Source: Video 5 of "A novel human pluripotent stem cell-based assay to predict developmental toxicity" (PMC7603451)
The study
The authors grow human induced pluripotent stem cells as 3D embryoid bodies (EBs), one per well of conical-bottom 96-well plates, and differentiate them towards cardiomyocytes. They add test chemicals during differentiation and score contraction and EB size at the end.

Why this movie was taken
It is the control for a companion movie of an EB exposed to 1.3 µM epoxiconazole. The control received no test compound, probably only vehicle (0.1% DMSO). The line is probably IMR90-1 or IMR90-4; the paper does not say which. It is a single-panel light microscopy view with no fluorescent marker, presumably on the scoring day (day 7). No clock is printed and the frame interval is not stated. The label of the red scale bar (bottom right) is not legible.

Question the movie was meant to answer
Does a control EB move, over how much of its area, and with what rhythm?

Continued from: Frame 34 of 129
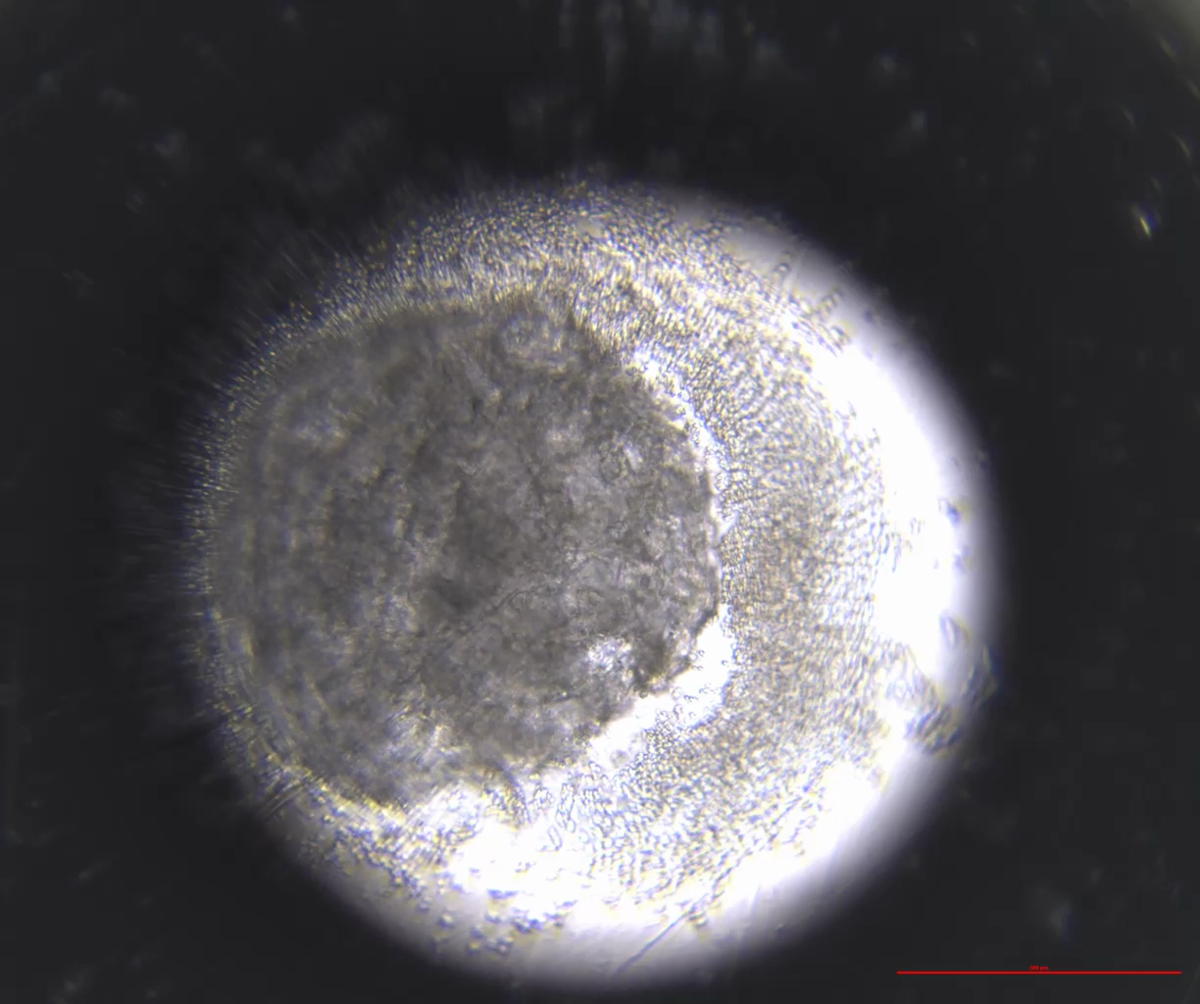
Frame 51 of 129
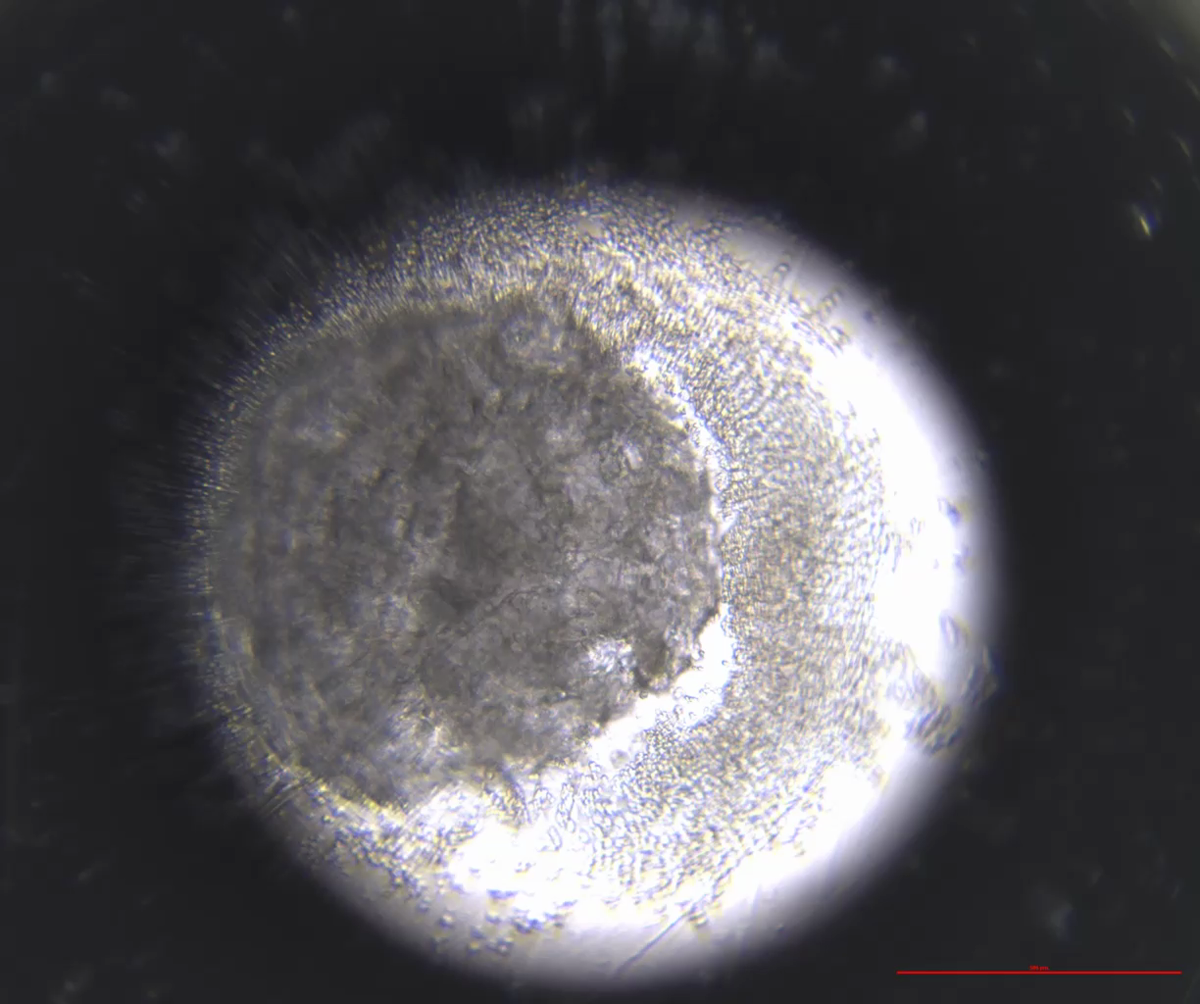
The embryoid body completes its recoil and then rests. For the first four or so frames the free margin and the bright patch creep the last part of the way back, each step smaller than the one before. From about frame 38 the tissue is nearly motionless, and no coordinated pull occurs in any frame up to the end of the interval. The beat was therefore a discrete twitch with a quick main recoil and a slow final settling.

The slow tail could reflect the last calcium leaving the cytosol, or viscous drag from matrix and passive cells; the movie cannot separate them. The contraction and main recoil together took about ten frames from the first trace, so rest is already longer than the beat. In immature cardiomyocytes generally, pacemaker currents and calcium release from stores slowly depolarise the membrane between beats until the next action potential fires. That electrical build-up would be invisible here, so stillness does not mean the cells are inactive.

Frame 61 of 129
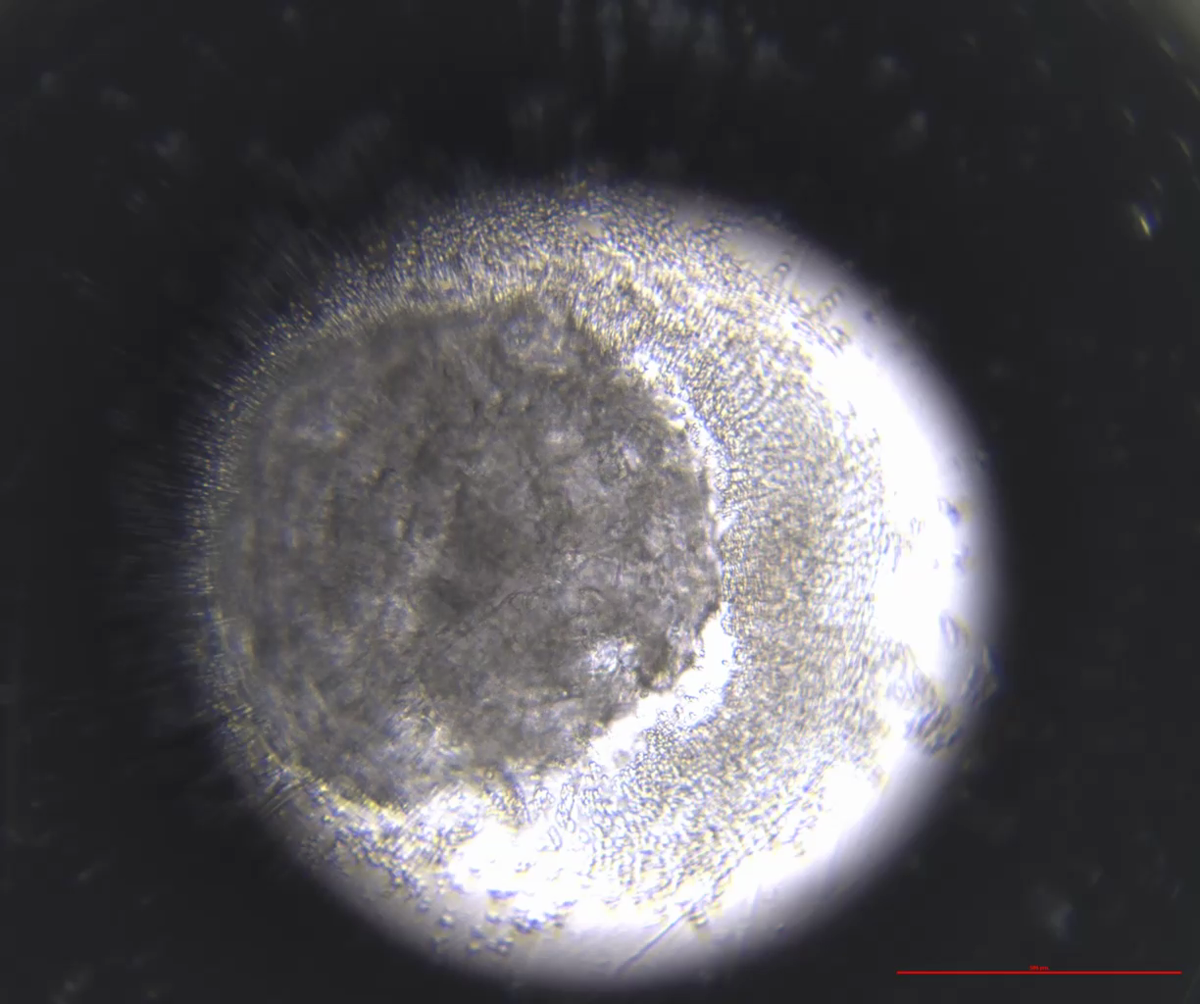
The embryoid body rests until frame 59 and then starts its second beat. The first pull appears at frame 60, when the upper free margin beside the ring-like structure and the tissue near it shift slightly. By frame 61 the contraction is unmistakable: the upper margin draws inward, the middle of the margin slides toward the ring and bulges outward, and the bright patch and cleft near the lower margin are dragged outward. The lower tissue on the well-wall side has scarcely moved.

This is the same opening pattern as in the first beat, in the same place. A repeated starting region suggests that one group of cardiomyocytes near the upper free margin usually fires or shortens first and strains neighbours that follow. Those cells could be acting as the pacemaker, or they could simply have the softest surroundings. No twitch interrupts the rest before this, so the pause without visible movement lasted about 20 frames. Tension did not build slowly beforehand: the tissue stays flat and then moves abruptly, as expected when cells cross an action potential threshold.

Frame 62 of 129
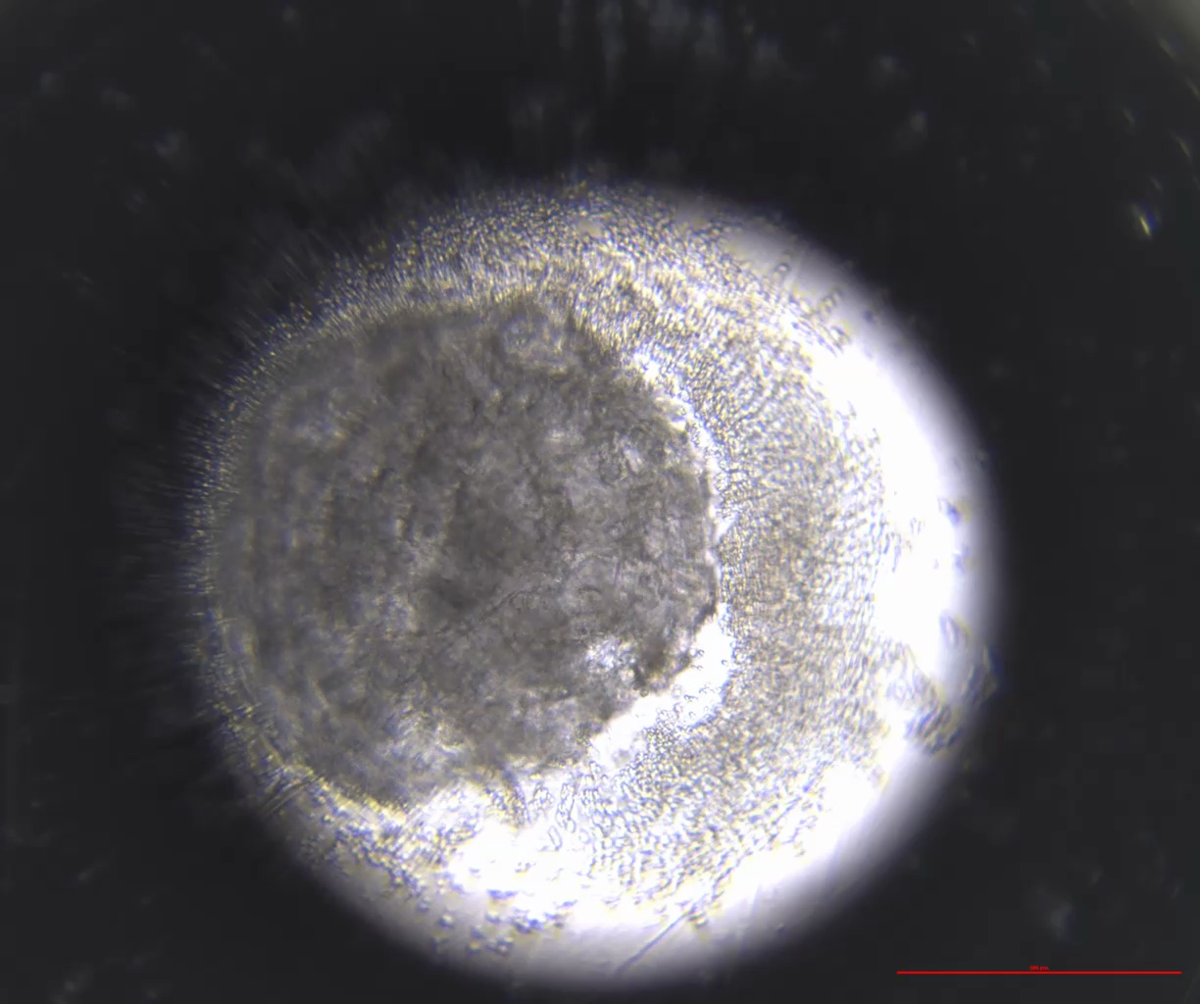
The second contraction spreads through the embryoid body. Within one frame the middle of the free margin reverses from a slight outward bulge to an inward pull, the bright patch and cleft switch direction and move toward the interior, and the lower tissue on the well-wall side slides toward the open side. The same regions followed in the same order in the first beat, about a frame after the pull beside the ring-like structure. Deeper and wall-side tissue therefore shares the beat, and not only the compliant free edge.

Cardiomyocytes have probably fired another action potential that passes through the same coupled network, with calcium engaging their contractile proteins region by region. The first two visible onsets are about 33 frames apart, at frames 27 and 60, with no beat between them. The recoil already in progress at the start of the recording, matched to the later recoils, places an earlier onset about 32 frames before the first. Up to this point firing looks fairly regular, although two intervals, one of them inferred, are too few to establish a rhythm.

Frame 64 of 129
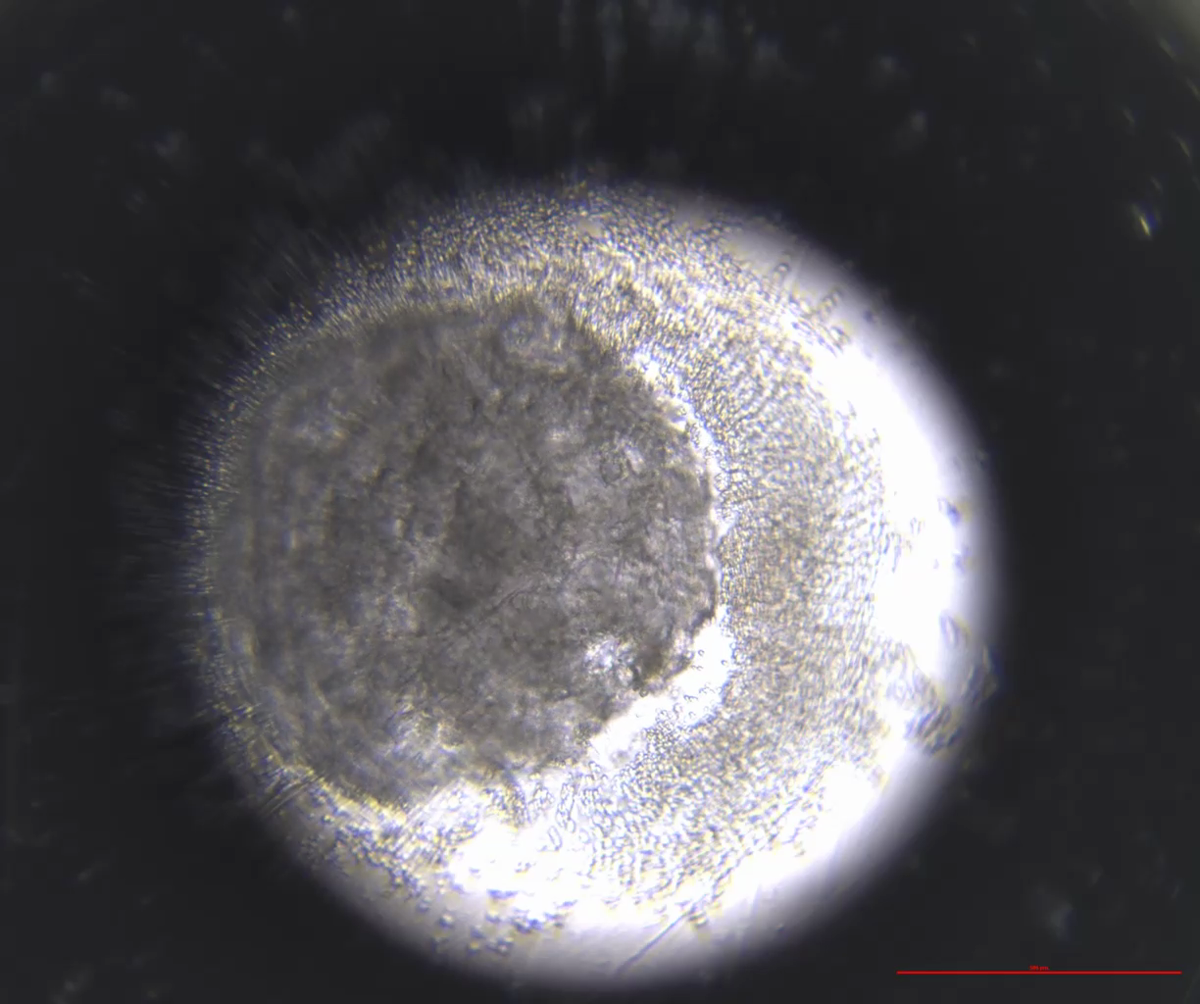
The embryoid body reaches peak shortening and begins to relax. In the first step the free margin draws in further, and the lower tissue on the well-wall side reaches its greatest excursion. In the second step total displacement starts to fall: the wall-side tissue turns back while the middle of the free margin stays drawn in and slides along its edge. The bright patch and cleft lie furthest toward the interior at about this time.

The peak comes about three frames after the first trace and has the same size as in the first beat, within about one per cent. Such repeatability suggests that the same coupled cardiomyocytes are recruited each time and pull through the same mechanical links, which random cell movement or settling would not produce. Similar calcium release in each beat would also be needed. The margin again relaxes later than the lower tissue, so that lag belongs to the tissue and was not an accident of one beat. Whether it reflects late-firing cells or passive mechanics remains open.

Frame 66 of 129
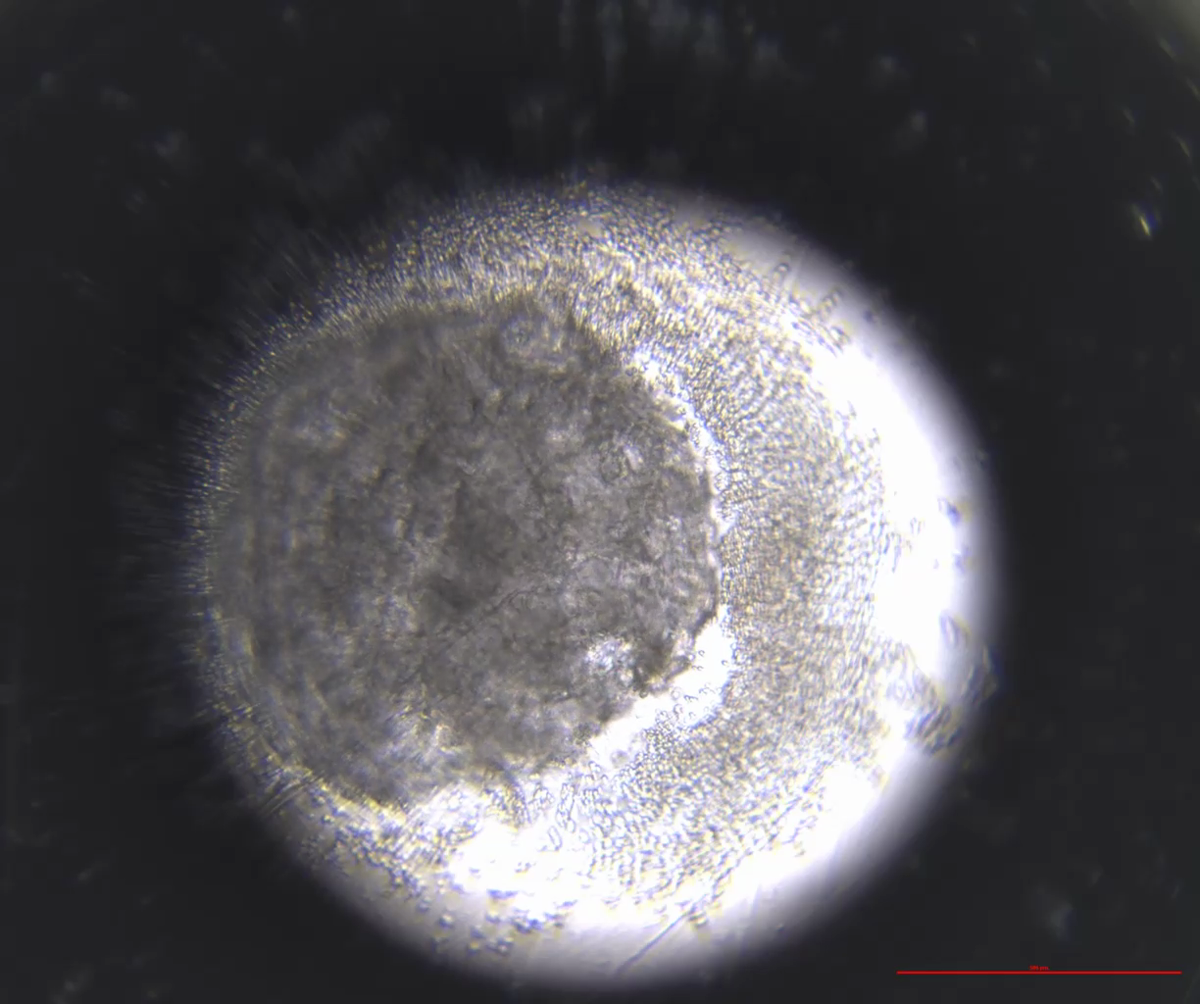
The embryoid body is in the main recoil of its second beat. Over two frames it loses about half of its remaining displacement: the middle of the free margin eases outward, the bright patch and cleft near the lower margin move back with it, and the ring-like structure and the lower wall-side tissue return toward rest. The recoil is therefore shared by both halves of the body.

The second beat now has both a pull and a return, with a time course that closely overlays the first. If the same coupled cardiomyocytes fired both times, similar calcium release and removal, acting against the same elastic neighbours, would give this repeatable curve. A beat that relaxes as readily as the one before it also shows no sign of calcium or tension accumulating between beats, at least at the level of tissue movement. Passive recoil may do much of the work here, since stretched tissue will spring back as soon as the cross-bridges let go, so the rate need not report calcium removal directly.

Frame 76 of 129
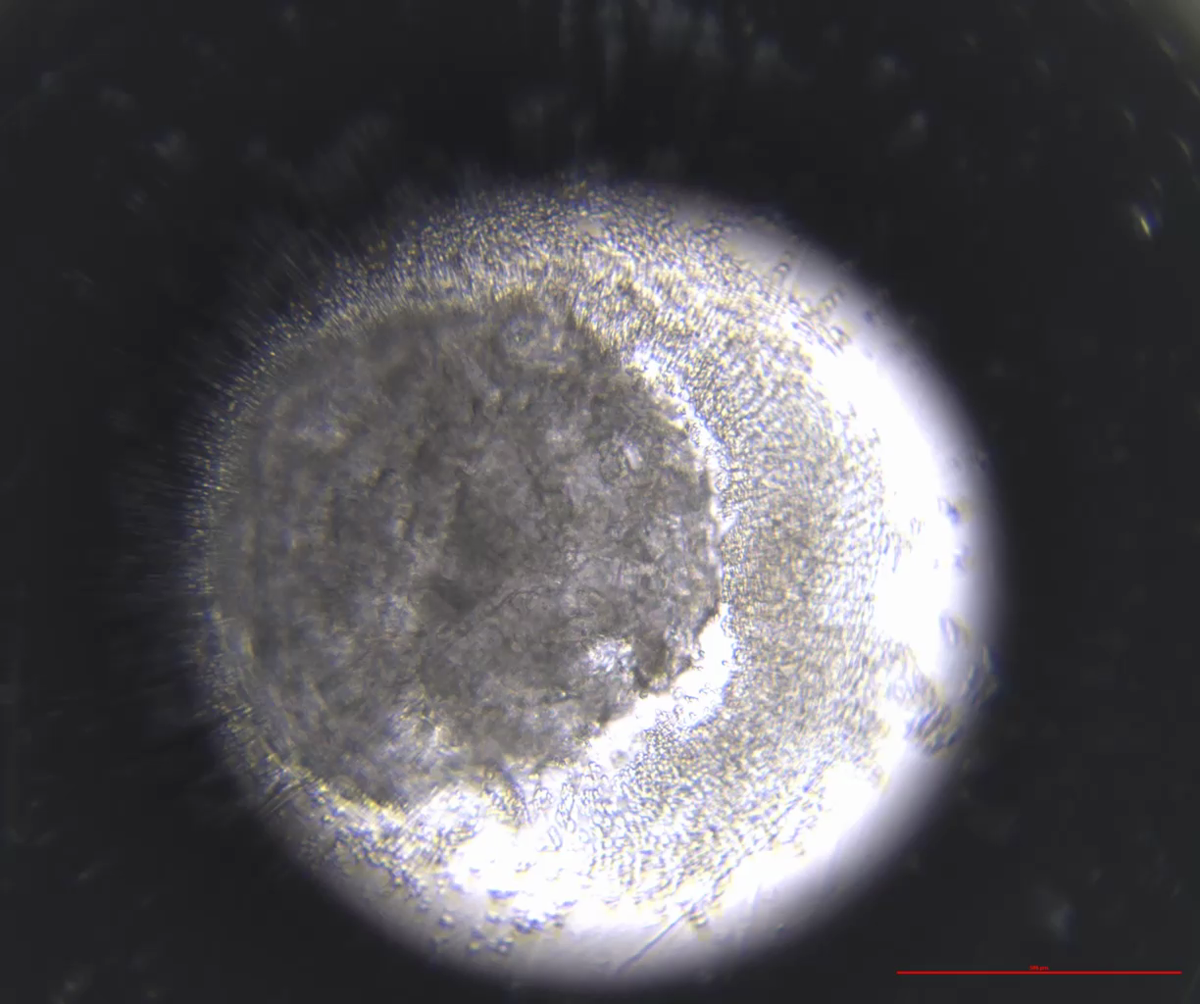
The embryoid body finishes relaxing from its second beat and settles back into rest. The free margin, the bright patch and the wall-side tissue all complete their return, quickly over the first two or three frames and then by ever smaller amounts, until movement is almost gone by the end. No new pull occurs in any frame.

This repeats the sequence after the first beat: recoil, slow settling, then stillness. The tissue returns to the same resting shape within a very small residual, which suggests elastic recovery as cardiomyocyte tension falls and not lasting rearrangement of cells. Calcium has probably dropped below the level that engages the sarcomeres, while the membrane may already be drifting toward its next action potential.

If the spacing of 32 to 33 frames continues, the next pull should start near frame 92 or 93. A clear departure from that would show that the waits between beats vary even though the beats themselves do not.

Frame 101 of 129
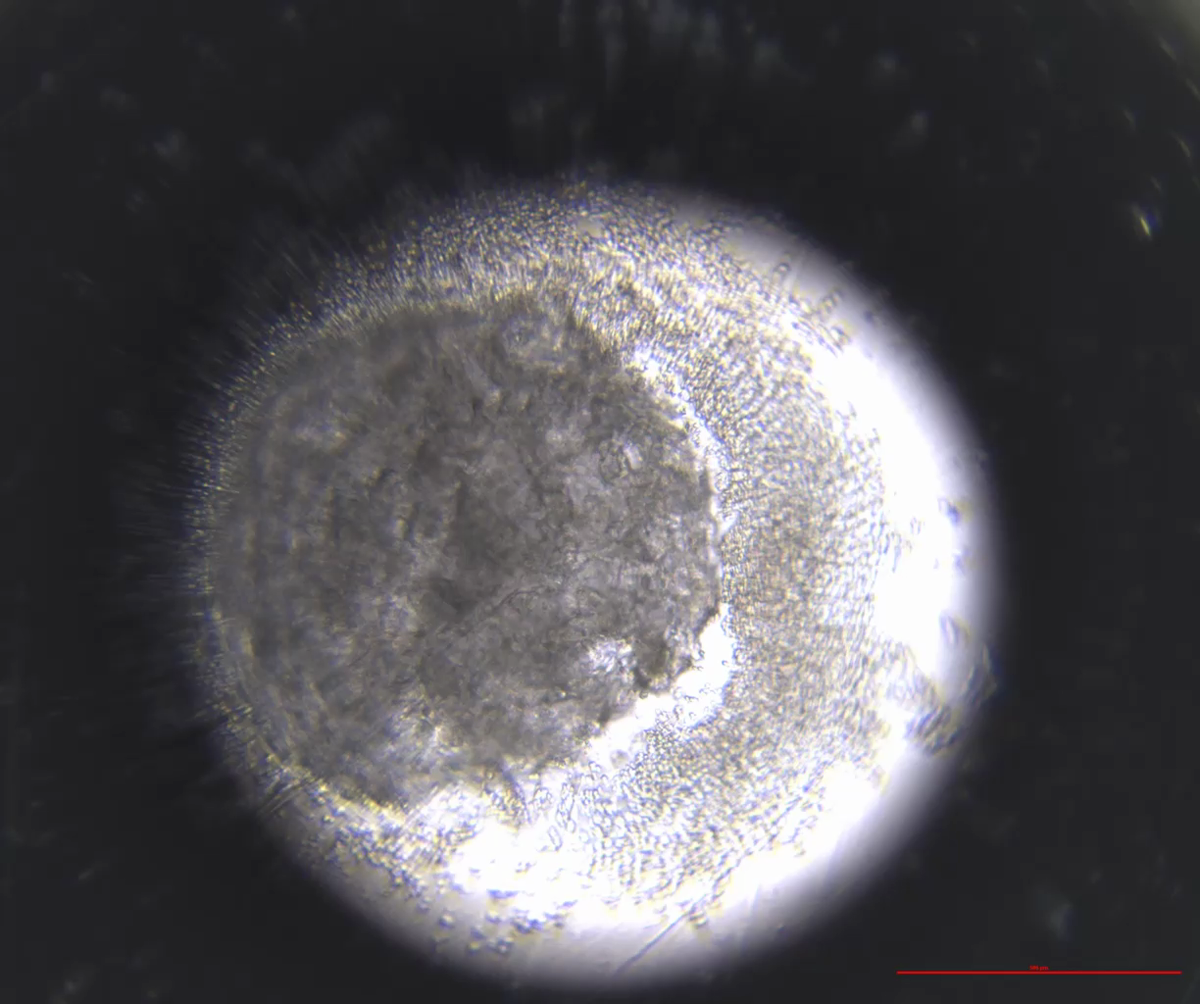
The embryoid body stays at rest for the whole interval. Its free margin, ring-like structure, bright patch, cleft and wall-side tissue hold their positions in every frame, with no pull and no slow drift. The forecast near frame 92 or 93 fails outright, so this wait is clearly longer than the two before it. At the very end there may be a first trace of movement, too faint to separate from an image refresh at that moment.

The flat resting shape suggests that no appreciable tension develops during the pause. The electrical state is hidden: the pacemaker cells may simply have depolarised more slowly this time, or they may have fired without exciting enough of the tissue to move it. A failed or blocked impulse would leave no mark in this kind of view. Variable waits are not unusual, since cardiomyocytes derived from human pluripotent stem cells generally show beat rate variability (PMC6773847). The rhythm is therefore not strictly periodic, even in an untreated body.

